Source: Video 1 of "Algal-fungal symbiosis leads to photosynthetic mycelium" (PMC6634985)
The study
The authors grow the filamentous soil fungus Mortierella elongata (strain AG77) together with the single-celled marine alga Nannochloropsis oceanica (Noc), and use microscopy, isotope tracers and nutrient-poor media to study how the two interact.

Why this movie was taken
It compares the two organisms, alone and together, in phosphate-buffered saline (PBS), which supplies no carbon source. AG77 mycelium, Noc cells, or AG77-Noc aggregates from a 7-day co-culture were washed three times, kept in PBS for about 2 days, then placed in glass-bottom dishes in PBS with 0.25% low-gelling agarose. Transmitted-light (DIC) time-lapse, no fluorescent marker or stain. Three labelled panels: AG77 alone (top left), Noc alone (bottom left), AG77 and Noc together (right, larger). The dark mass in the right panel is in the aggregate sample. One image every 20 min for 4 days. No scale bar or running clock is visible in the frames supplied.

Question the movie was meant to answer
Does the growth of the fungus in nutrient-limited buffer differ with and without the algal cells?

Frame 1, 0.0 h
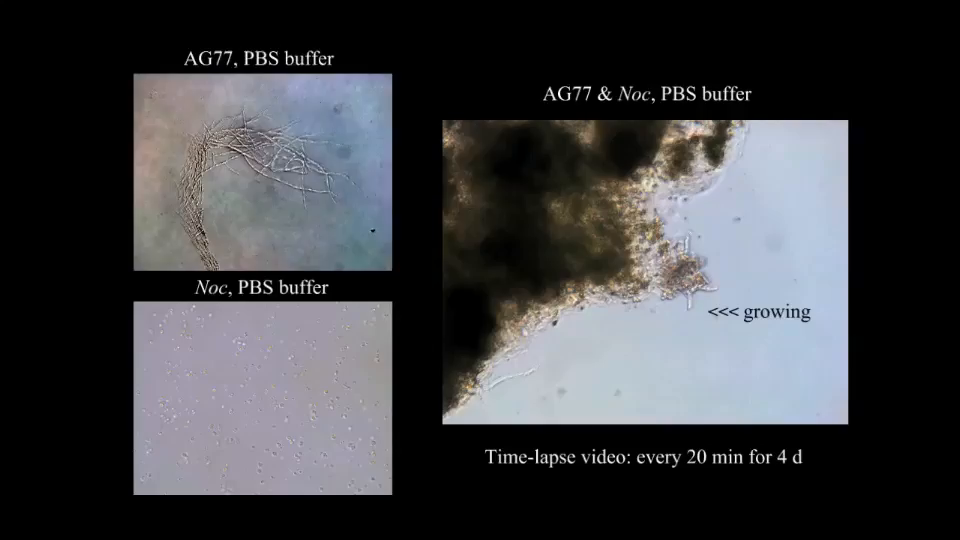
Mortierella elongata feeds by absorption and grows at its hyphal tips, where turgor and vesicles delivering wall material and membrane push each tube forward. A hypha can extend only as far as its carbon, nitrogen and lipid stores, or new uptake, allow. Nannochloropsis cells are tiny, walled photosynthesisers that fix CO2 and store much of it as lipid. PBS provides phosphate and salts but no carbon or nitrogen source, so after washing and two days of starvation the fungus alone must live on reserves or recycled cytoplasm, while the fungus in the aggregate might also draw on algal products, either released by living cells or leaking from dying ones. The experiment asks whether that difference shows up as tip growth.

At the start, AG77 alone is an established mycelium, its hyphae bundled at one end and fanning into separate branches at the other. Noc alone is a sparse scatter of single cells. In the co-culture, the aggregate is too thick to transmit much light, probably because algae are packed among hyphae; granular, pigmented cells crowd its thinner rim. Short hyphae already project from a small outlying clump, and a longer one lies along the margin. The authors label the clump "growing", but one frame cannot show extension.

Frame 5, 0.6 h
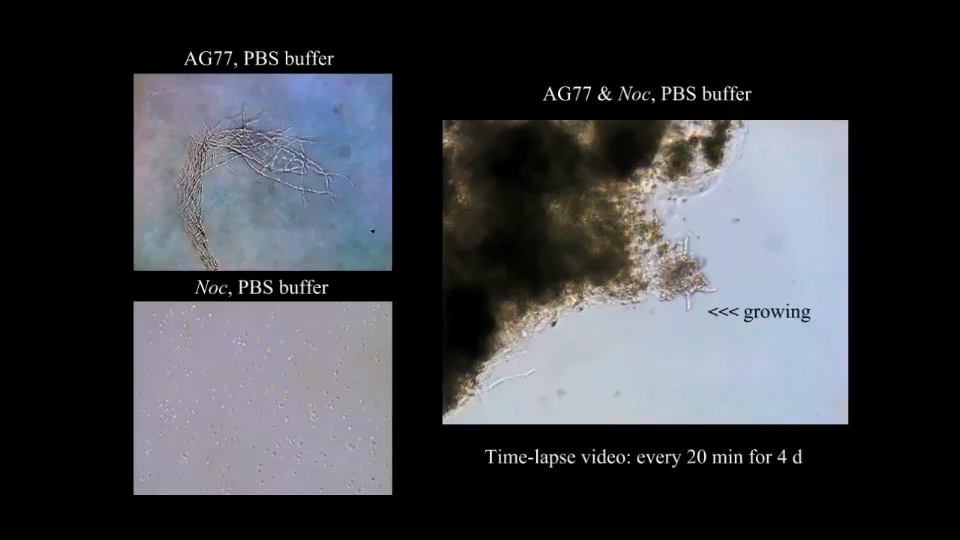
Neither partner visibly grew over this first half hour or so. The AG77-alone hyphae keep the same tips and branch pattern, the *Noc* cells neither move nor visibly increase in number, and the short hyphae on the aggregate's outlying clump are no longer than before. The shift in background tint around AG77 is an illumination change, not a fungal response.

In rich media, many filamentous fungi extend tens of micrometres or more per hour, so the unmoving tips suggest that the fungus is not growing quickly in either sample, though without a scale bar slow extension could go unseen. That would fit hyphae coming out of two days of starvation, with little carbon or nitrogen to spare for new wall and membrane. Settling after transfer into agarose could also delay growth. The interval is too short to separate fungus alone from fungus with algae, and "growing" remains the authors' label.

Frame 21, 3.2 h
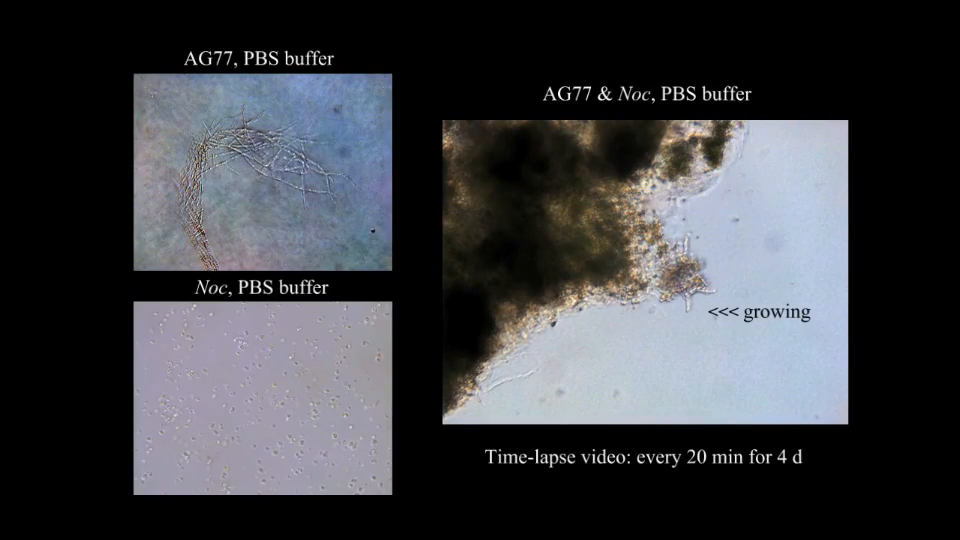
Both fungal samples remain arrested at this resolution: after about three hours, the AG77-alone hyphae end at the same tips, and the short hyphae on the aggregate's outlying clump, like the longer one along its margin, have not visibly lengthened or branched. *Noc* cells alone keep their positions and show no clear increase in number; their darker outlines probably reflect a small focus shift rather than swelling or death.

Contact with algae therefore does not produce rapid extension in these hyphae, even though any carbon or nitrogen leaking from neighbouring cells would have only a short distance to diffuse. Supply may be too slow to support fast tip growth, or the starved hyphae may first need to rebuild their growth machinery; the images cannot separate these. A brief pause from mounting now explains the stillness less well, but a longer lag remains possible. The fungus-alone hyphae also show no obvious collapse, though an intact outline does not prove that they are alive.

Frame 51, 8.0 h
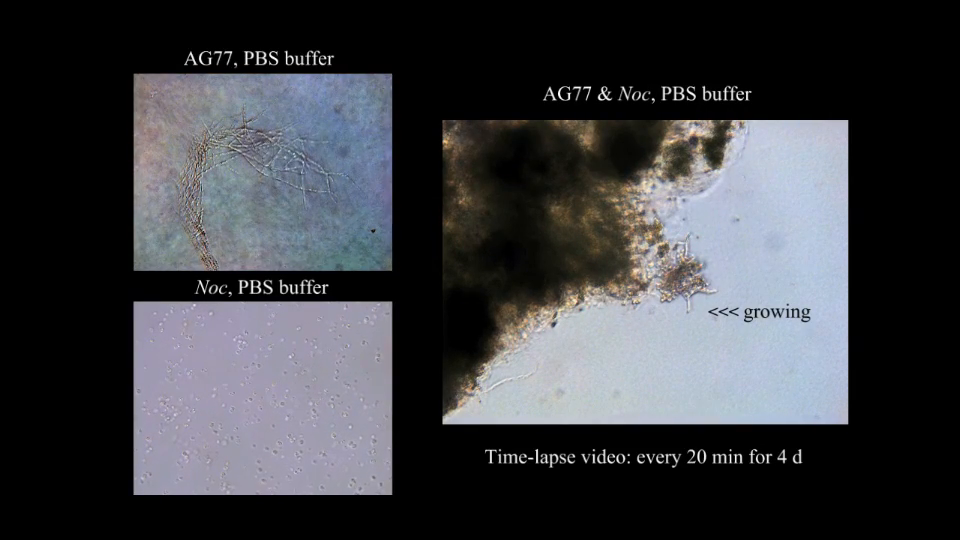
Eight hours in, neither fungal sample shows measurable tip growth, but the solitary fungus is starting to look different inside. The AG77-alone hyphae gain no length or branches, yet several tubes that were smooth and refractile at 3.2 h now look fainter and broken into beads. That could be cytoplasm breaking up around vacuoles or lipid droplets as the fungus consumes itself, though a small focus change could add to it.

The short hyphae on the aggregate's outlying clump still reach about as far into the agarose as before and end in blunt, unbranched tips. If algal partners are supporting the fungus, the benefit so far is too small or too slow to appear as extension. It could be going into maintenance, or into growth inside the opaque mass, where this movie cannot see it.

*Noc* alone also holds steady, with no clear increase in cell number. That is a weak test of starvation, because *Nannochloropsis* typically needs many hours to a day or more to double even in good medium, and here it has no nitrogen supply beyond its own reserves.

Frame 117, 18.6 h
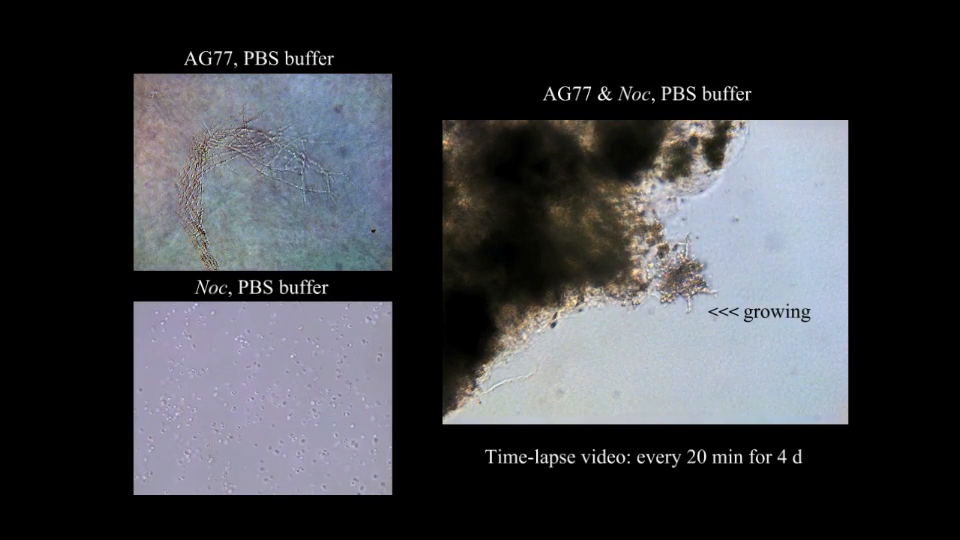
The fungus in the co-culture has started to grow: by 18.6 h fine new branches are emerging from the outlying clump. The thick hypha pointing into open agarose carries a small fork near its tip, first visible at about 15 h, a thin hypha leaves the clump's lower edge, and short bristles line its outward side. The older thick tubes have not lengthened, so the fungus is opening new apices rather than restarting most of its old tips.

The lag of about 15 hours fits starved hyphae that must first rebuild their tip-growth machinery. The means could come from neighbouring algae or from the fungus's own stores; no obvious algal loss is visible at the thin rim.

The AG77-alone hyphae form no new branches. Their contents look more beaded than at 8 h, so the two samples now differ in both growth and internal state.

*Noc* alone shows no clear rise in number, over a period when well-fed cells might have begun dividing. That fits nitrogen limitation, though it does not show whether the cells are alive.

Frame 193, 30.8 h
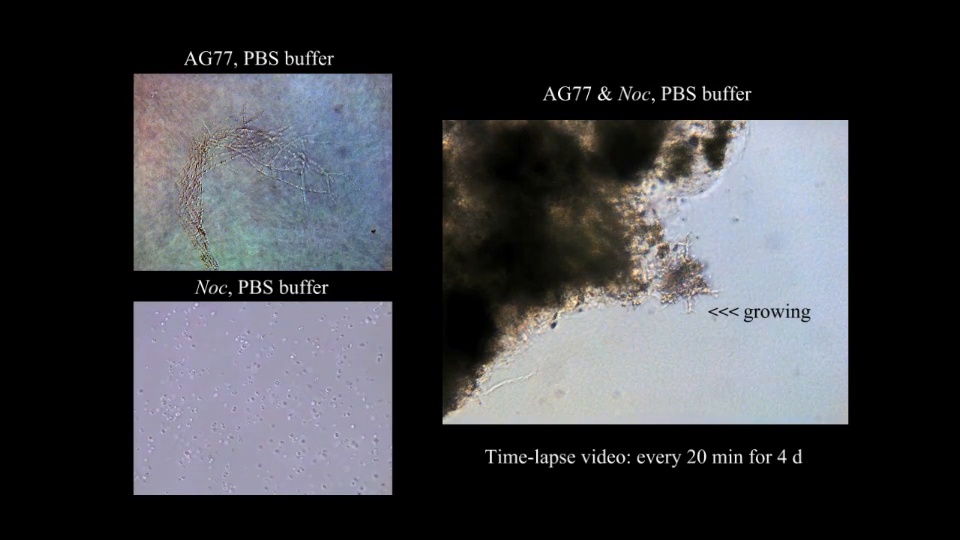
The co-cultured fungus is now clearly branching. The blunt hypha on the clump's lower side has sprouted a thin branch on each side of its tip since 18.6 h, the outward-facing hypha's fork has lengthened by about one old hyphal width, and fine hyphae fringe the lower edge. The new tubes are visibly thinner than the ones they grow from.

Thin regrowth from thick tubes is a known starvation pattern: in carbon-starved *Aspergillus niger*, narrow secondary hyphae grow from surviving compartments at the expense of emptied ones (PMC3527191). The clump could be doing the same, with algal products, recycled cytoplasm or both paying for the new wall. Thin tubes cost less wall and membrane per unit length, so they would let a poorly supplied fungus explore further. The thin rim shows no obvious mass loss of algae as a source.

The AG77-alone hyphae make no such branches, although they too are starved, and their outermost thin end is fading from view.

*Noc* alone still shows no clear increase in number, consistent with continued nutrient limitation.

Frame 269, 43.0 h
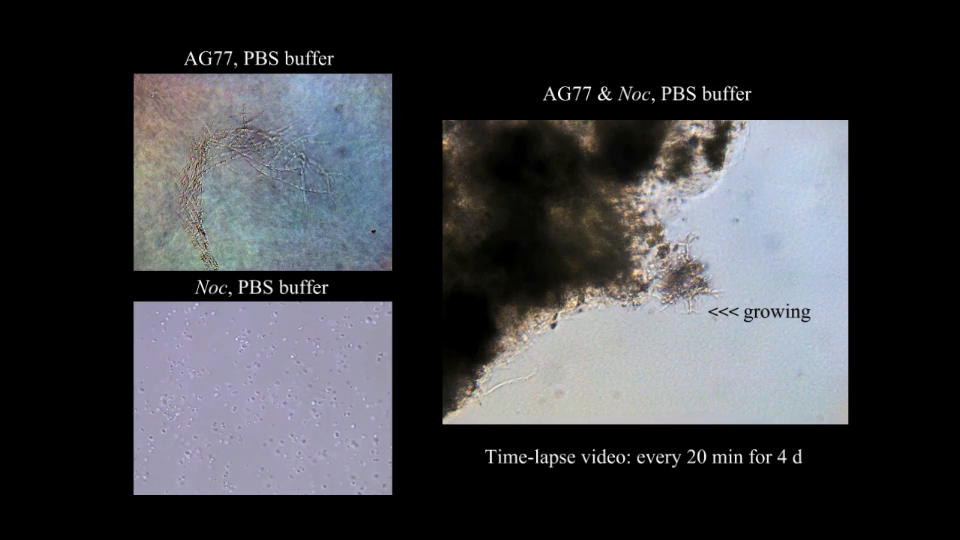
The co-cultured fungus is in its most active visible phase of growth on the outlying clump. The side branch on the lower hypha has advanced by rather more than one old hyphal width in 12 hours, its partner on the other side has also lengthened, and further thin hyphae now fill the lower fringe. The upper projection bends and forks, adding thin curved branches.

If the old tubes have the 5–10 µm width reported for *M. elongata*, this branch extends at only about 0.5–1 µm per hour, against roughly 125 µm per hour for AG77 colonies on a nutrient-poor agar (PMC6779839). Growth that slow, spread over many apices, suggests that supply of carbon or nitrogen limits each tip. Nearby algae could provide it, but larger fungal reserves carried over from co-culture could also pay for it; this movie cannot trace the source.

The AG77-alone hyphae add neither length nor branches, so the two samples have diverged. *Noc* alone shows no clear increase in number or widespread loss of cells.

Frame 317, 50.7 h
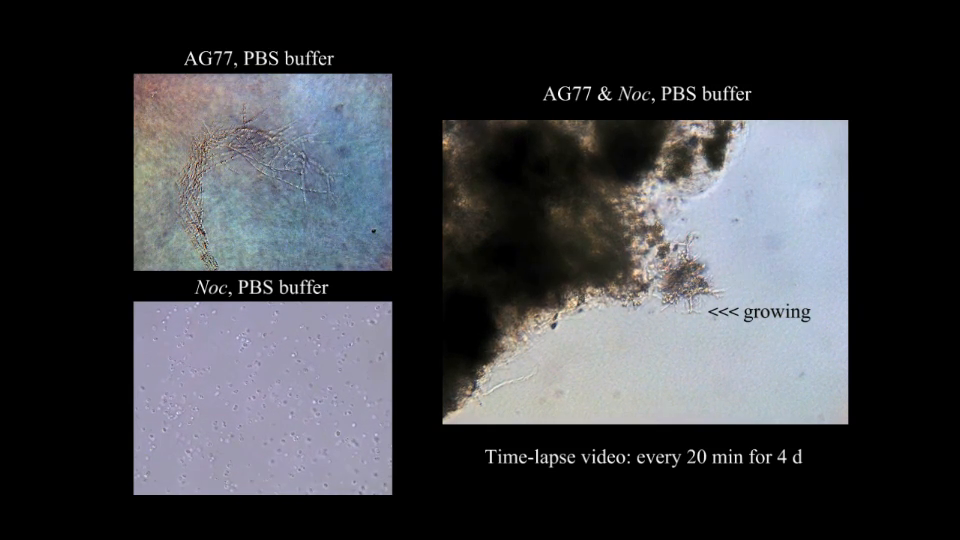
The co-cultured fungus is slowing. The thin branches formed by 43 h all persist, but the lower side branch and the outward-facing fork gain only a small fraction of an old hyphal width in nearly eight hours, less than their earlier pace would predict. The curved branches on the upper shoot are easier to see. Local supply may be running down, or being shared among more tips. There is no acceleration of the kind expected if algal lysis had suddenly released nutrients.

The AG77-alone hyphae make no new branches after more than four days in PBS, counting the pre-incubation. Their beading persists, possibly as lipid droplets, which *Mortierella* is known to accumulate, or as gaps in the cytoplasm. The thin outermost end of the mycelium can no longer be told from the background. Withdrawn contents would explain this, as would focus or rising image noise. If lipid remains, nitrogen rather than carbon could be what holds the tips back, but unstained images cannot tell.

*Noc* alone shows no clear division or loss.

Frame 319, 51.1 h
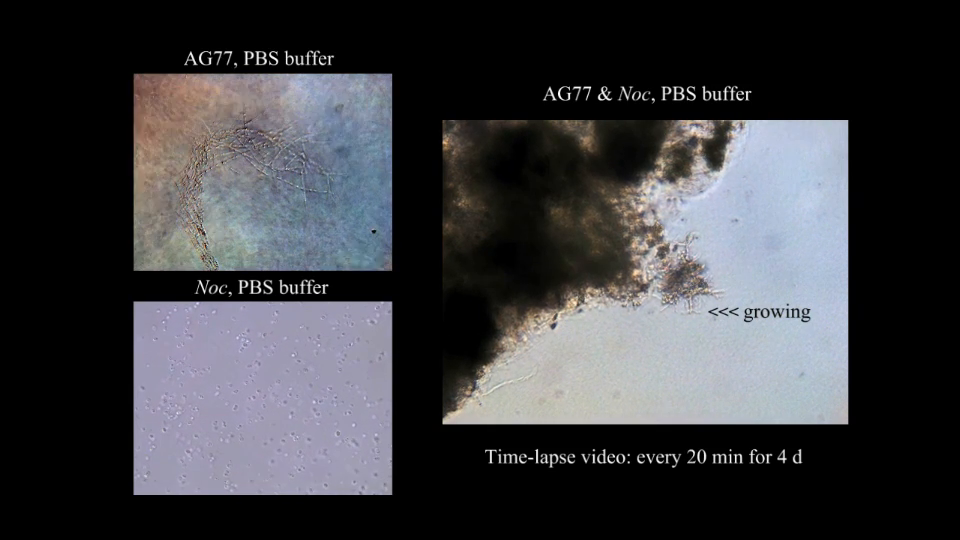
Neither organism visibly changed over these 25 minutes or so. The thin branches on the aggregate's outlying clump keep their reach and forks, which is expected even while they grow: at the fastest pace seen so far, rather more than an old hyphal width in half a day, a tip would advance far less than this movie can resolve in so short a time. The stillness therefore counts neither for nor against algal support, but it does rule out a sudden burst of extension.

The AG77-alone hyphae gain no branches, and the abrupt change in tint and texture around them comes from the image, not the fungus. Their beaded look persists through it with broadly the same spacing, so it is not a single-frame artefact. It would fit stationary lipid droplets or vacuoles in quiet hyphae, though images this far apart cannot show whether cytoplasm is streaming. *Noc* alone shows no division or loss.

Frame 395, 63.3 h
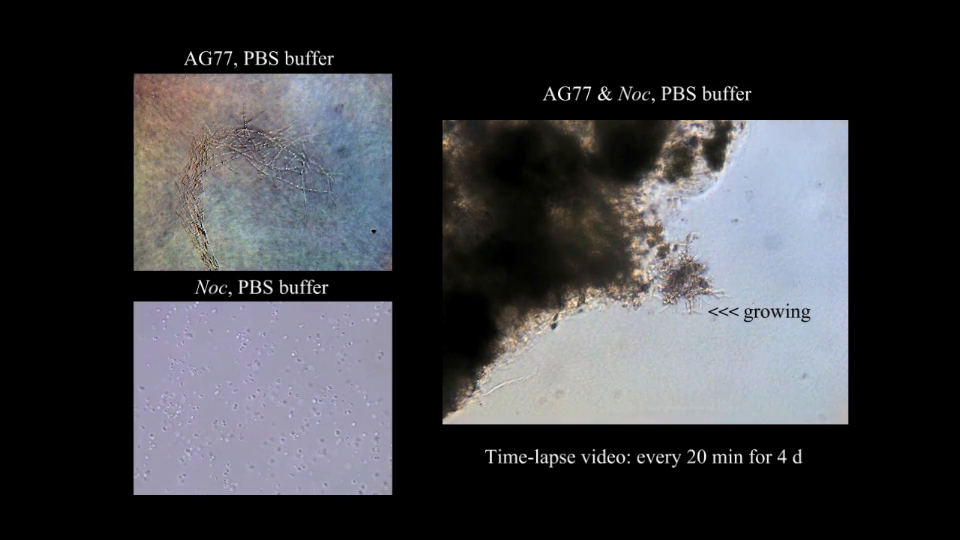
The co-cultured fungus grows at few tips over these 12 hours. The lower arm of the outward-facing fork lengthens into open agarose, by roughly an old hyphal width, while the side branches on the lower hypha gain almost nothing and the upper shoot keeps its reach. The clump is softening in focus, so small changes elsewhere could be missed.

One advancing tip among many stalled ones would fit a mycelium sending scarce carbon and nitrogen to selected apices, perhaps those with the best internal supply. It could also reflect uneven release from the few algae next to each hypha. The long marginal hypha adds no clear length.

The AG77-alone hyphae make no new growth. Their beads hold broadly the same positions throughout, which argues against sustained bulk flow carrying contents toward growing tips. Stationary lipid droplets, vacuoles or gaps in retracted cytoplasm would fit, so these hyphae could be dormant or dying.

*Noc* alone shows no clear division or loss, consistent with continued nutrient limitation, though not proof of survival.

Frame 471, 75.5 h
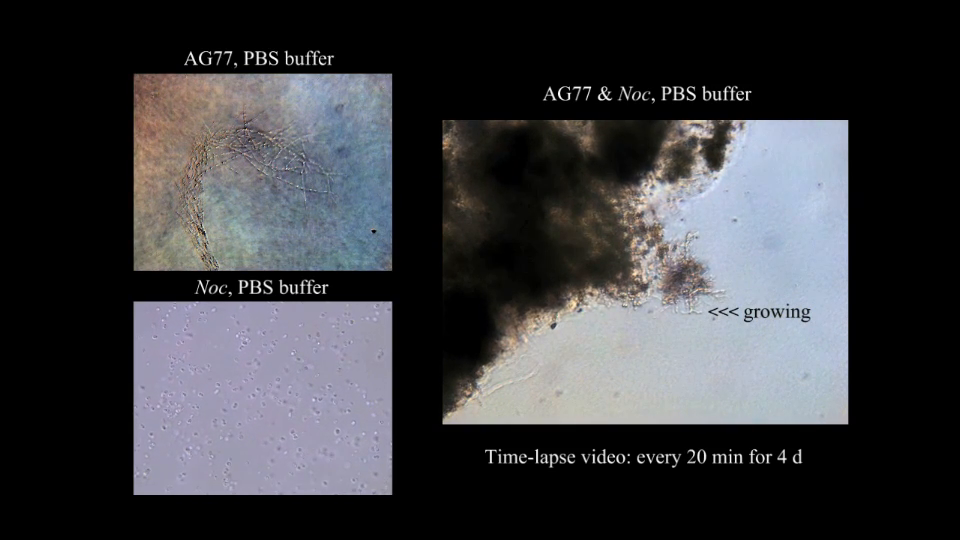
The co-cultured fungus adds little length to its established branches in this interval. An abrupt refocus at about 70 h makes the clump's interior paler and its lower hyphae crisper, and it accounts for most of the apparent change: the sideways branches on the lower hypha were there long before and have the same reach just before and just after it.

Growth probably continues at one place. After the refocus, a thin hypha on the clump's lower edge, on the side nearest the main mass, comes to reach further into the agarose. With established branches nearly stalled, that again fits a small supply spent at one or a few apices. Nearby algae could provide it, but so could recycled fungal cytoplasm or reserves.

The sharper view also shows how thoroughly the fungus has fringed the clump, with fine hyphae projecting from most of its free edge where there were only a few thick stubs at the start.

The AG77-alone hyphae show no new branches and keep their beads. *Noc* alone shows no clear division or loss.

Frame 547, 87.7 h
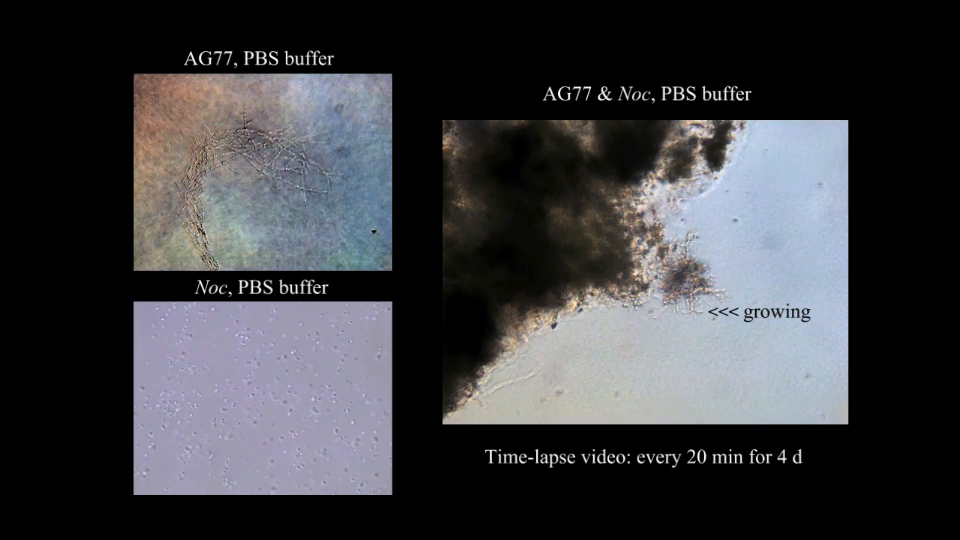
The co-cultured fungus opens new tips again. Since 75.5 h a thin branch has grown downward from the end of the lower hypha, appearing at about 80–82 h, and a fine, curved hypha has emerged from the upper shoot by about 85 h. The finger-like fringe facing open agarose also stands out more. Focus is steady over this interval, so these are new hyphae rather than old ones coming into view. The older side branches hold their reach, as walled tubes would whether or not their tips are active.

New apices appearing while others stand still points to slow, patchy growth, with carbon and nitrogen probably moved from place to place within the mycelium.

The AG77-alone hyphae show no new branch and keep their beads, nearly six days into PBS including the pre-incubation. The difference between samples fits algal support, but does not prove it: the aggregate's fungus may have entered PBS with larger reserves, and the solitary hyphae may no longer be viable.

*Noc* alone shows no clear division or loss, so starvation has not caused obvious mass lysis there.

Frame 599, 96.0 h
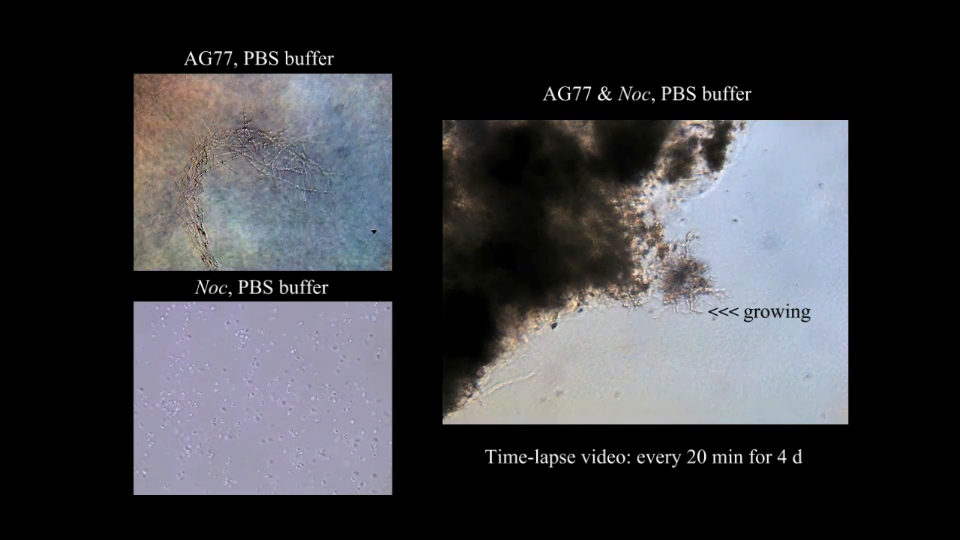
The co-cultured fungus ends the four days without much further resolvable growth: over these last eight hours the downward branch, the curved hypha on the upper shoot and the older side branches keep about the same reach. None has retracted. The clump that began with a few blunt, thick hyphae now carries a fringe of thin branches on most of its free edge, and these have persisted, so they are structures and not passing focus effects.

The AG77-alone hyphae finish with no new branch, beaded contents and an outermost end lost to view. The movie therefore shows new hyphal growth only in the sample with algae, probably paid for by scarce carbon and nitrogen. Algal release is a plausible source, but reserves built up during co-culture, or recycling of the old thick hyphae, would look the same; isotope tracing or a viability test of the solitary hyphae could help separate these.

*Noc* alone still shows no clear division or loss.

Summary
*Mortierella* hyphae extend by delivering wall and membrane material to their tips, which PBS can support only from reserves, recycled cytoplasm or a neighbour's products. Neither fungal sample grew through 8 h. In the co-culture, fine branches began to emerge from the aggregate's outlying clump at about 15 h. By 30.8 h the lower hypha had sprouted a thin branch on each side of its tip and the outward-facing one had forked. Growth was clearest to 43 h, when one branch gained rather more than an old hyphal width in 12 hours, and slowed after that. Scattered tips kept advancing, and new branches appeared at about 80–85 h. By 96.0 h thin hyphae fringed most of the clump's free edge.

The AG77-alone hyphae made no new branches. They became beaded from about 8 h, and a thin outermost end was lost to view by about 50 h. *Noc* alone showed no clear division or mass loss, consistent with nutrient limitation but not proof of survival.

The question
Yes, in these samples. The fungus grew beside algae and not detectably alone. Comparing 8.0 h with 43.0 h shows it best: blunt, unbranched hyphae on the clump became branched ones with a fringe of thin tubes. Comparing 75.5 h with 87.7 h shows later new branches under steady focus. Over the same intervals, AG77 alone gained no hyphae.

The growth is slow and comes from one clump in one aggregate. The abrupt refocus at about 70 h sharpened branches that were already there, but cannot explain those that appeared before or after it. The movie does not show that algae caused the growth: carried-over reserves, different starting viability, or sheltered conditions in the aggregate could also matter. Isotope tracers in this pair report exchange of carbon and nitrogen (PMC6634964), which makes algal supply plausible. The images do not show whether any algal contribution came from living or dying cells.

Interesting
1. The new hyphae are thinner than the tubes they grow from, and most old tips do not restart. Carbon-starved *Aspergillus niger* also makes thin secondary hyphae by recycling older compartments (PMC3527191), so part of this growth could be self-funded. I am confident in the pattern and unsure of the cause. Tracking tips in z-stacks while imaging isotope-labelled algal carbon and nitrogen would test it.

2. Solitary hyphae become beaded, with stable spacing, and a distal end fades, yet they make no thin regrowth. They may hold lipid droplets or vacuoles, or be withdrawing cytoplasm into surviving segments. Beading is fairly clear; fading is uncertain because image noise rises. Lipid and viability dyes, then transfer to rich medium, would separate storage, dormancy and death.

3. The clump and the algae-rich rim darken gradually and lose some of their pigment tint, mostly in the first two days and so before the refocus. Algae could be losing pigment or being degraded, or denser hyphae could be covering them. Confidence is low because illumination changed. Chlorophyll autofluorescence with a dead-cell stain, followed over time beside growing tips, would test this.

